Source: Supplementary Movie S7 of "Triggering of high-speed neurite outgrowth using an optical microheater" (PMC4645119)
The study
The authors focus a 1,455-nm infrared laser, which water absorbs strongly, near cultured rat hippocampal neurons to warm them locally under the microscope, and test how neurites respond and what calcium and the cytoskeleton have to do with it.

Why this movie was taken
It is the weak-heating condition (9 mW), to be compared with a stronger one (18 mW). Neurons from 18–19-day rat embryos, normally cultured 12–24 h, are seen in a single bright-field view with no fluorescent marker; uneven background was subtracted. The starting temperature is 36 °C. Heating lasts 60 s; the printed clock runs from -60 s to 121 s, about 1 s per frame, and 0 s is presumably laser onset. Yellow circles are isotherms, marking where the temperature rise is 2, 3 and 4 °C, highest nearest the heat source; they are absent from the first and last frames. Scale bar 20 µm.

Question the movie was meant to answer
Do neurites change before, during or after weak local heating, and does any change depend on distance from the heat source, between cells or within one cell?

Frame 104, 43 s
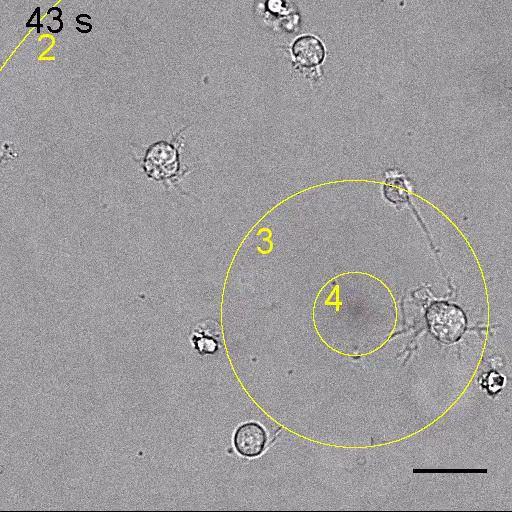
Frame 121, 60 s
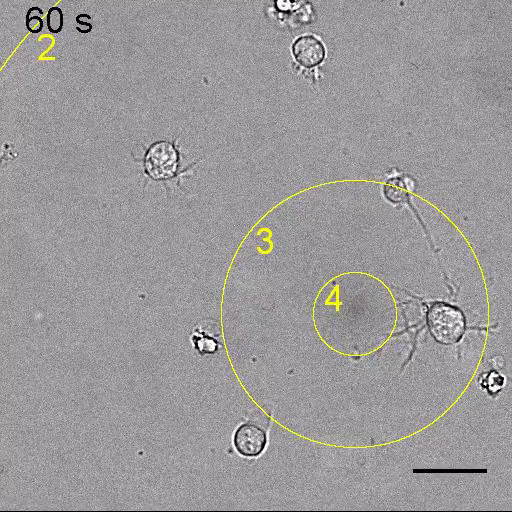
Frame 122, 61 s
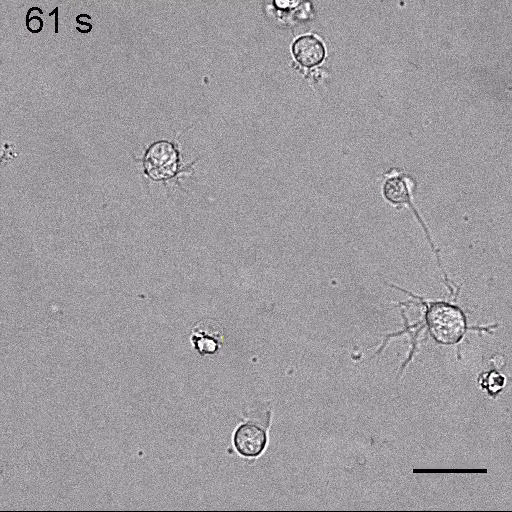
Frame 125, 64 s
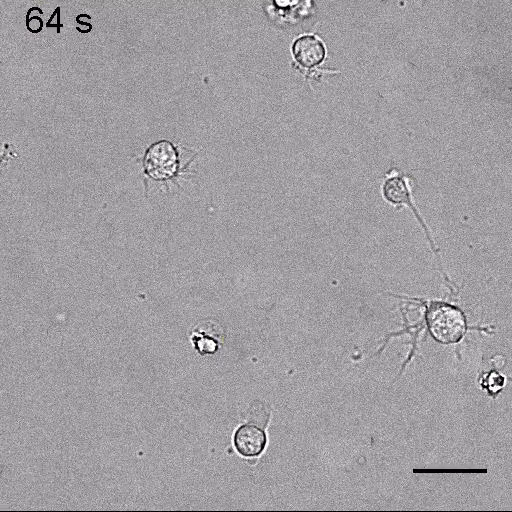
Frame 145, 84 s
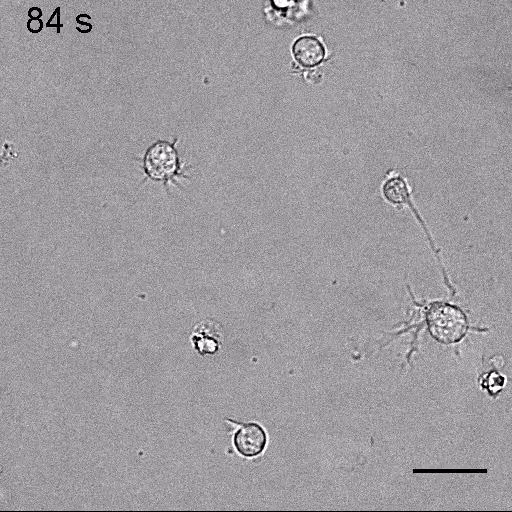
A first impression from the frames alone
One warm-side branch lengthens late in heating and outlasts it. Seen: the branch thickens and reaches the 4 °C line around 38-43 s. When the isotherms vanish at 61 s, it continues about 7-8 µm along where that line had been. No comparable process occupies this place in the unheated minute, although fine spikes were sharp then. It does not recoil when heating ends; its distal part pales over the next minute while the thick base holds. Inference: a delayed response with memory, for example filopodial extension followed by filling or stabilisation, rather than a direct and instant temperature effect. Alternatives: spontaneous growth in the most active cell, or a process brought into focus or laid down by flow.

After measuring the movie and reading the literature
Warmed neuron branch grows, then partly outlasts heating
One branch of one young neuron grew towards a gentle heat spot and was still partly visible a minute after the heat went off, as the paper's own figures and model already lead one to expect.

What could not be tested comes first: no z-stack, no cytoskeletal label, and no usable distribution of spontaneous gains from the other cells. Everything below concerns one branch of one cell, chosen after the event.

Young hippocampal neurons constantly put out and withdraw fine processes. Did one branch of the largest cell do more than this, with a delay and a memory?

The branch is real. It becomes dark and continuous on the side facing the heat at 35-39 s, crosses the 4 °C line, and ends about 17-18 µm along its path at 61-62 s, 7-8 µm beyond the line. In the unheated minute nothing on this path went beyond 10.3 µm. Distal ridge strength was at background (1.3-1.4) and reached 6.8 after heating, while debris and bead contrast stayed steady.

The first reading needs correcting. The distal part did not appear when heating ended; it lay partly beneath an opaque line and is visible beyond it from 41 s. Unheated processes had reached about where the line is later drawn. Another heatward process of the cell crossed the line by about 19-27 s, so the delay belongs to one branch. A free process settling into focus at 35-39 s cannot be excluded.

After heating the branch does not snap back. Its distal strength falls to about 3.4-3.5 while the base stays strong. Fading is measured; shortening is not, because the tracer varies between 9 and 17 µm.

Five other movies show extension during heating in 5 of 5, clearly heatward in 3. Loss after heating was gradual in 4 of 4, although two processes in S6 were almost gone by 121 s. The one flow-only cell did not grow. A distant cell here may also have gained 4-5 µm. The simplest account is heat-stimulated outgrowth with slow withdrawal. Microtubule filling is untested.

The source paper covers it. Fig. 2b shows this cell at 60 s with arrowheads on its warm side, one at the hidden tip. The text singles out the cell's asymmetric growth. The model puts actin-led extension in the first 20 s and microtubule-driven change at 20-60 s. Neurites are said to shrink after cooling, and Fig. S7 shows most length kept a minute later. Only this branch's own post-heat trace is unpublished.

Verdict: a true but ordinary example, partly masked by the overlay, with no evidence of memory beyond slow loss.

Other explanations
1. Pre-existing or free process coming into focus or settling on the glass (contributes at 35-39 s: about 30%; sole cause: about 8%). For: several µm darken within about 4 s; the paper itself excludes 'non-attached fluctuating neurites' in one analysis. Against: reach goes on rising from about 16 to 18 µm over the next 20 s. Needs z-stacks; cannot be run.
2. Spontaneous fluctuation (about 8%). For: the most active cell; unheated processes reach about 10 µm here. Against: 0 frames beyond 10.3 µm in the unheated minute; gain well above the paper's spontaneous mean. Needs a distribution of unheated cells; my attempt failed.
3. Convection, or the loose cell drifting through at about 11-18 s (under 4%). For: that cell crosses this place. Against: the branch appears about 20 s later; flow alone gave 2.7 ± 2.3 µm in the paper, n = 8, and no clear growth in the 1 cell of S8.
4. Compression ghost of the isotherm (about 1%). For: the distal part runs along the former line. Against: only on that arc, moves and lasts a minute, seen beside the line from 41 s. Masking of the time course by the line is a real artefact.
5. Delayed thermal memory specific to this branch (about 3%). No evidence beyond slow loss.

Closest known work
Nearest: PMC4645119 (source, opened): same cell, very likely the same branch marked; same delay model; post-heat lengths at 11 mW. Left as new: only the individual post-heat trace of one branch at 9 mW. PMC8921355 (opened, passages): authors' review, restates heatward elongation. PMC4962095 (opened, passages): near-infrared temperature gradient repels axons; opposite sign. PMC11082174 (opened, passages): PC12 cells, 30 min to 1 h heating, neurites measured up to 24 h; other timescale. PMC4805541 (search opening only): actin waves and microtubule growth in unheated multipolar neurons; a lead, not a test.

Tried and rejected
Sector reach for four cells: halos disconnected processes and a neighbour's axon merged with the target, so no between-cell comparison is claimed. Corridor tracer: jumps by several µm when gaps open, so post-heat tip length is not claimed. Fixed-path kymograph: underestimates length when the branch moves sideways. Automatic fit of the inner circle failed. Overlay ghost and global defocus tested and rejected. An earlier draft claimed that the shaft shortened by 100-119 s; withdrawn, since the tracer does not show it consistently.

